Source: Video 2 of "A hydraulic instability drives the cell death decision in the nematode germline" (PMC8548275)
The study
The authors image the gonad of living adult hermaphrodite C. elegans, measure germ cell volumes and cytoplasmic flows, and ask what decides which germ cells grow into oocytes and which die. The gonad is a tubular syncytium: germ cells surround a central cytoplasmic compartment, the rachis, and each connects to it through an opening called a rachis bridge.

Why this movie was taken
It follows individual germ cells and their rachis bridges in the proximal region of an adult germline of strain SWG007; no treatment is mentioned. The strain carries NMY-2::GFP (non-muscle myosin II) and LifeAct::mKate (filamentous actin, germline promoter). Left: NMY-2 alone in grey. Right: NMY-2 in green, LifeAct in purple/magenta. Each frame is a maximum intensity projection. White arrows were added by the authors to point out chosen cells. The printed clock runs from 0 to 37 min over 75 frames, so about 30 s per frame. Scale bar 5 µm. The direction of the gonad axis is not stated.

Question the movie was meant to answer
Do the shape, the myosin and actin signals, and the rachis bridges of individual germ cells change over time, and if so, how and in which cells?

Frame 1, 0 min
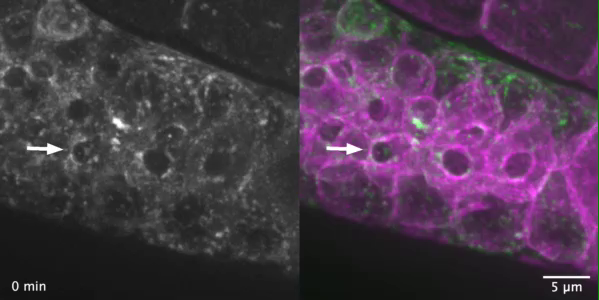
The proximal gonad holds germ cells arranged around a shared cytoplasmic core, the rachis, each opening into it through a bridge whose rim is lined by actin and non-muscle myosin II. In this region of the C. elegans germline, cytoplasm flows through these bridges: some cells gain volume and become oocytes, while others shrink and die. Actomyosin tension at the rim and cortex, balanced against the pressure in each cell, probably helps set bridge size and exchange.

At the start, most cells sit in an intact network with LifeAct outlining their borders. Several round openings, about 2–3 µm wide, are rimmed by LifeAct with patchy NMY-2, as expected for open bridges; because this is a projection, some dark circles could instead be nuclei. The arrowed cell has one of the smaller openings, with NMY-2 around its rim. Nearby, NMY-2 is concentrated in a dense clump beside a small rounded cell, perhaps a contracted or closing bridge, though one frame cannot show this. Larger, angular cells along the gonad edge are probably growing oocytes. Streaks of NMY-2 with little LifeAct near the opposite edge probably belong to the somatic sheath, since LifeAct is germline-expressed.

The test is whether neighbouring cells and bridges now diverge.

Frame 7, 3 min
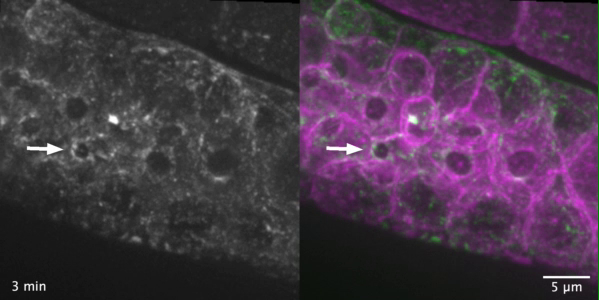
The germ cells are already behaving differently from their neighbours. The arrowed cell's opening goes from about 2 µm across, with a loose, uneven rim, to a slightly smaller, more compact one ringed by NMY-2 puncta, while two larger bridges nearby stay open at about 3 µm. This would fit a rim whose actomyosin tension is starting to win over the pressure holding it open, but the change is small and tilt of the rim could contribute.

The dense NMY-2 clump persists and tightens, and LifeAct increasingly overlaps it, while a smaller clump next to it fades by about 2 min. LifeAct now outlines a complete rounded cell around the clump, so it lies within that cell's outline rather than beside it, as I first described. A contracted bridge seen over the cell remains plausible, but so does an internal actomyosin aggregate.

Near the gonad edge, a border between two larger cells becomes a sharp LifeAct line; a slight focus shift could explain this as well as actin recruitment.

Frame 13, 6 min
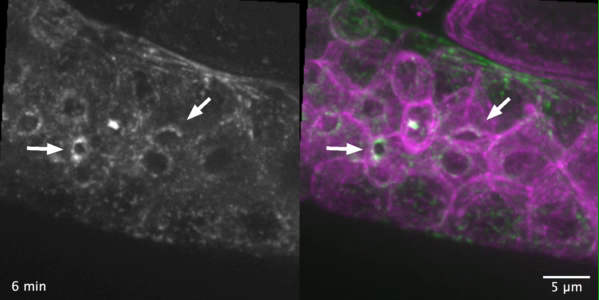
The arrowed bridge now looks actively constricted: its opening narrows from about 1.5 µm to little over 1 µm, while NMY-2 builds from scattered puncta into a bright, nearly continuous ring. Most of the brightening comes in the last minute. Myosin loading as the hole shrinks favours rim contraction over the simple tilt I allowed for earlier, though actual closure has not been seen.

A second bridge, newly arrowed at 5 min, is a slit rather than a circle, with NMY-2 along one side of its rim. Its width fluctuates, so it may be deforming or seen obliquely, while the round bridge beside it stays open at nearly 3 µm. Bridge behaviour is therefore local to each cell.

The cell containing the NMY-2 clump gains a heavier LifeAct outline, perhaps cortical actin build-up. Borders sharpen elsewhere too, so a focus shift probably contributes. A LifeAct-rich sphere about 1.5 µm wide appears near the gonad edge around 4 min, then shrinks by 6 min, possibly a bleb or an internalised fragment.

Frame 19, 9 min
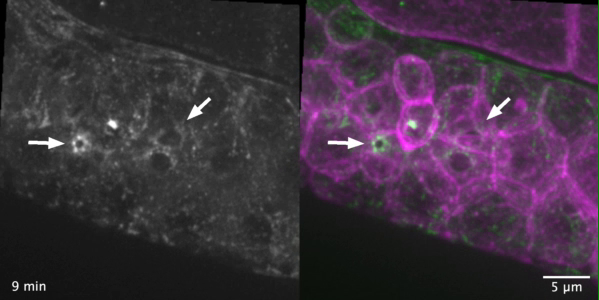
The arrowed bridge keeps constricting, though more slowly. Its opening goes from a slightly oval hole to a round one about 1 µm or less across, and NMY-2 spreads from a few bright rim patches into a broad rosette of puncta all around it. Myosin probably crowds as the rim perimeter shortens, although fresh recruitment would look the same. The bridge remains open.

The second arrowed bridge follows another path. It stays a slit with NMY-2 mainly along one edge until about 7 min, then looks lens-shaped between LifeAct lines, and by 9 min both gap and myosin are faint. It could be collapsing sideways, but sheath fibres and a nearby large dark circle fade too, so a depth shift is equally likely. The round neighbour stays open, perhaps slightly narrower.

Two adjoining rounded cells, one holding the persistent NMY-2 clump, keep strong cortical LifeAct without clear shrinkage. The LifeAct sphere persists to 9 min, so the shrinkage I reported was not lasting; a stable internalised fragment now seems likelier than a transient bleb.

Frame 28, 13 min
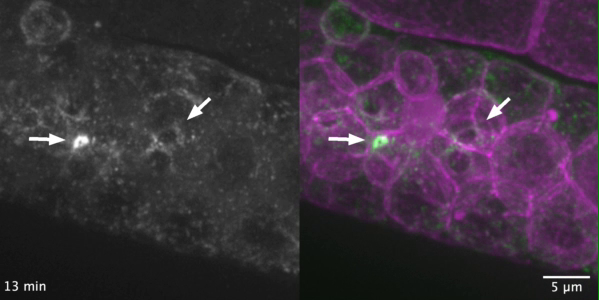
The arrowed bridge has almost closed. Its opening goes from about 1 µm to a pinhole of half a micron or less, mostly after 10.5 min, as the NMY-2 rosette collapses into a compact, intense clump. A contractile rim winning over the pressure that held it open would do this, leaving the cell nearly cut off from rachis flow, though a residual gap remains.

The second bridge is not collapsing, as I had suggested. A myosin-lined arc reappears at 10–10.5 min, NMY-2 then extends around the rim, and the 2.6 µm-long slit becomes a rounder opening about 1.9 µm long, possibly the start of constriction. Its round neighbour stays open, perhaps narrower.

The rounded cell with the older clump loses that clump by about 10.5 min, and its cortical LifeAct gives way to an even, diffuse fill. Cortical breakdown in a dying cell is possible, but sheath fibres vanish and other bridges appear too, so a focus shift probably contributes.

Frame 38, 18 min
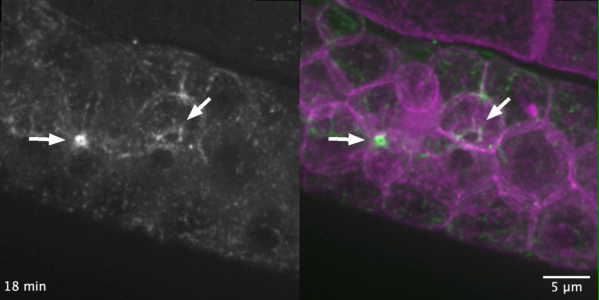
The first arrowed bridge is now in its last, slow phase of closure. At 14 min NMY-2 still forms a ring around a dark pinhole; by 16 min the hole is mostly filled, and the myosin then compacts from roughly 1.7 to 1.3 µm across. Total NMY-2 at the rim peaks near 16 min, more than three times its level in the first 5 min, so the rim has probably recruited myosin rather than only crowded it. Contraction probably slows because little perimeter is left to shorten. A faint dark centre at 18 min leaves complete sealing unproven.

The second bridge stays open as an NMY-2-lined oval and narrows a little, mostly after 16 min. That gives weak support to constriction, since tilt could do the same. The round neighbour below it stays dark and at least 2 µm wide, with only a thin, patchy myosin rim; it is probably still an open bridge, though a nucleus is not excluded.

The diffuse LifeAct fill is now completely featureless, brighter than its surroundings and without a sharp edge, while borders beside it are crisp. That is how a bright, actin-rich cell would glow from just outside the imaged depth, so breakdown of its cortex is not shown. The LifeAct sphere travels about 2 µm, suggesting a mobile fragment.

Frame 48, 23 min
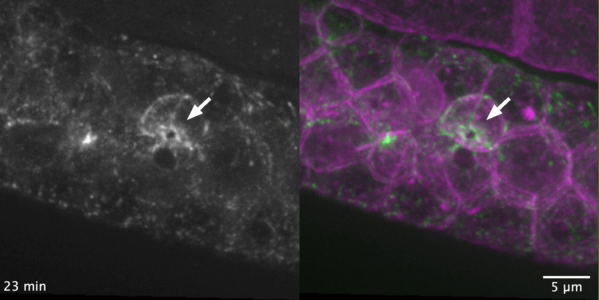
The first arrowed bridge appears to finish closing: its dark centre is gone by 19 min, leaving a solid NMY-2 knot. From 21 min the knot dims and becomes irregular as a straight LifeAct line appears across it. Myosin may be dispersing from the closed rim while a continuous cell border forms there, though a depth change could also expose that line. A gap below optical resolution cannot be excluded.

The second bridge now clearly constricts. It is still a flattened lens almost 2 µm long at 20 min, but becomes a round hole of roughly 0.8 µm by 22 min, inside a broad rosette of NMY-2. This repeats the first bridge's sequence about 15 min later, so each rim probably contracts on its own schedule. NMY-2 also lines this cell's cortex, but the cell does not obviously shrink. The dark circle below stays open at 2 µm or more with a thin, even NMY-2 rim, as expected of a relaxed bridge. An unarrowed opening just above the first knot, about 2 µm wide in the first minutes, comes back into view at roughly 1 µm among scattered NMY-2 puncta. It has probably narrowed too, without the dense rosette, although tilt could contribute.

The diffuse LifeAct glow dims and its rounded neighbour softens next, which fits both cells passing out of the imaged depth one after the other rather than merging.

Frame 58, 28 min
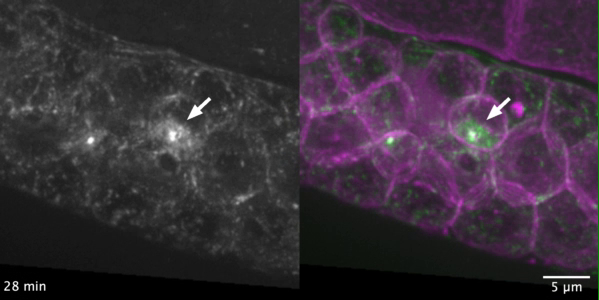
The second arrowed bridge now reaches near-complete closure. Its roughly 1 µm hole holds steady until about 25 min, then collapses to a C-shaped slit by 26 min and a solid NMY-2 focus by 28 min, within a looser myosin cloud. The uneven collapse suggests tension built up around the rim before it gave way, though a residual pore below resolution could remain.

The cell itself rounds up: a lopsided dome about 7 µm wide becomes a nearly circular profile about 6 µm wide with a continuous LifeAct border, while NMY-2 fades along its outer cortex. A cell losing its rachis connection would probably round under its own cortical tension; clear volume loss is not shown, and a depth shift may help complete the outline. Below it, NMY-2 starts to gather along the rachis side of the round opening, which is now slightly narrower.

At the first bridge, the irregular knot tightens by 24 min into a compact spot that persists at the edge of a rounded cell. Its peak stays as bright as before, but the total NMY-2 there is down to about half of its 16 min maximum. The closed rim therefore seems to shed its outer myosin while keeping a dense core. The upper rounded cell loses its sharp LifeAct outline by 26 min and becomes a faint, featureless glow, probably as it leaves the imaged depth.

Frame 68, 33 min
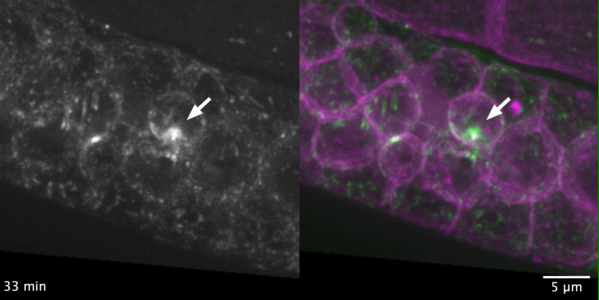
Both arrowed cells now seem to be isolated, rounded units, with their closed rims left as myosin-rich patches on the cortex. At the second bridge, closure is less abrupt than I reported: NMY-2 still curls around a small dark centre at 29–30 min, so a pore remained after 28 min. By 31 min it fills in, and by 33 min a compact focus sits at the rachis-side edge of the cell. The surrounding myosin cloud is smaller, and NMY-2 again traces part of the cortex. The cell stays close to 6 µm across, so rounding has not brought clear shrinkage.

At the first bridge, the round knot flattens between 31 and 32 min into a short bar along the border of a nearly circular, roughly 5 µm cell with a complete LifeAct outline. The closed rim is probably being absorbed into the cortex, where tension could stretch it, although a tilted view could also elongate it.

The unarrowed opening below the second cell may be starting the same sequence. It narrows to about 1.5 µm as an arc of NMY-2 builds along its rachis side and brightens by 31 min, yet it stays open and its cell remains broad. This opening lies at the apical edge of its cell, apart from a larger dark interior, so it is more likely a bridge than a nucleus. The largest neighbours still show no myosin foci, but their bridges have left the imaged depth, so they cannot serve as a clean comparison.

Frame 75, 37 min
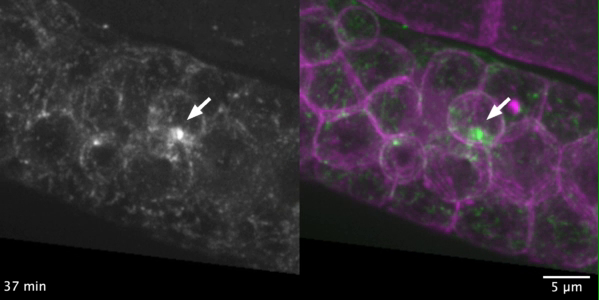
Both closed cells now seem to be in a remodelling phase, dismantling their old rims without reopening. At the first, the myosin bar keeps its length of about 1.5 µm until roughly 36 min, then shortens and dims to a small dot by 37 min, which fits gradual disassembly or absorption into the cortex. At the second, NMY-2 flickers between patches, then ends as one compact focus with no visible pore. LifeAct overlap at this focus weakens, so actin may be leaving before myosin, although depth is also shifting, as fading sheath fibres show.

Neither cell shrinks clearly after closing (about 5 and 6 µm). In other gonads, dying germ cells shed much of their cytoplasm while the bridge is still open and compact further later [PMC6053125], and rims finish constricting 30–45 min before a corpse is seen [PMC11376560], so this plateau is compatible with death. Bridges often widen beyond 4.5 µm as oocytes are loaded in the turn region [PMC6056237]; these closed from about 2 µm in small cells, so death is likelier than oocyte formation, but neither corpse formation nor engulfment is shown.

Overall, two bridges closed about 10 min apart. The opening below the second cell is down to roughly 1.3 µm, with NMY-2 along one side, and remains unclosed.

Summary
In the proximal gonad, germ cells share cytoplasm with the rachis through bridges whose actomyosin rims probably resist the pressure holding them open. Two arrowed cells lose these openings in turn. The first bridge, about 2 µm wide at 0 min, gathers NMY-2 into a bright ring by 6 min, narrows to a pinhole by 13 min and shows no gap from about 19 min. Its total NMY-2 more than triples by 16 min and then halves by 28 min. The second stays a myosin-lined slit or oval until about 20 min, becomes a round hole of roughly 1 µm by 22 min and fills in between 28 and 31 min. Both cells end as rounded units about 5 and 6 µm across, with complete LifeAct borders and a leftover NMY-2 focus, but without clear shrinkage after closing. Each rim probably contracts on its own schedule, and closure would cut the cell off from rachis flow. Elsewhere in this tissue, rims finish constricting 30–45 min before a corpse is seen [PMC11376560], but this movie does not show death.

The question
Yes: bridges, myosin and shape change, and most clearly in the two arrowed cells. NMY-2 concentrates as each opening narrows: 0, 6 and 18 min show this for the first bridge, and 18 and 28 min for the second. By 28 and 37 min both cells are rounded. The change is not confined to them: an unarrowed opening below the second cell stays 2 µm or more wide until about 23 min, then narrows to about 1.3 µm by 37 min with NMY-2 along one side, and another above the first knot falls from about 2 to 1 µm with less myosin. The largest neighbours stay broad or angular, but their bridges leave the imaged depth. LifeAct completes the cell outlines, but changes less specifically, and depth shifts affect it. The movie answers clearly for bridge closure with myosin enrichment, and partly for shape. It does not show cell volumes, pressure, cause or final fate, and closure below optical resolution cannot be proved.

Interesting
First, the closed rims leave NMY-2 foci that last at least several minutes. The first loses about half its myosin while keeping a bright core, and ends as a small cortical dot. They may be stable ring remnants, like those left after cytokinesis. I am fairly confident they persist, less so of their nature. Photobleaching NMY-2 and co-imaging anillins would test this.

Second, two rounded cells already have complete LifeAct outlines by 6 min, one with an especially heavy cortex and an NMY-2 clump. Actin and myosin are known to enrich at the cortex of dying germ cells [PMC11376560], so these may have closed and entered death earlier. Both later turn into featureless LifeAct glows, as at 18 and 28 min; depth shifts explain this better than breakdown. Confidence in death is low. Full z-stacks with CED-1::GFP, repeated in ced-3 mutants, would test for death and engulfment.

Third, a LifeAct-rich sphere near the gonad edge appears at about 4 min, is present at 18, 28 and 37 min, and wanders by up to about 3 µm while brightening. It may be a germ cell fragment taken up by a sheath cell. Its persistence is fairly certain, its identity a guess. Sheath membrane and phagosome markers would locate it.

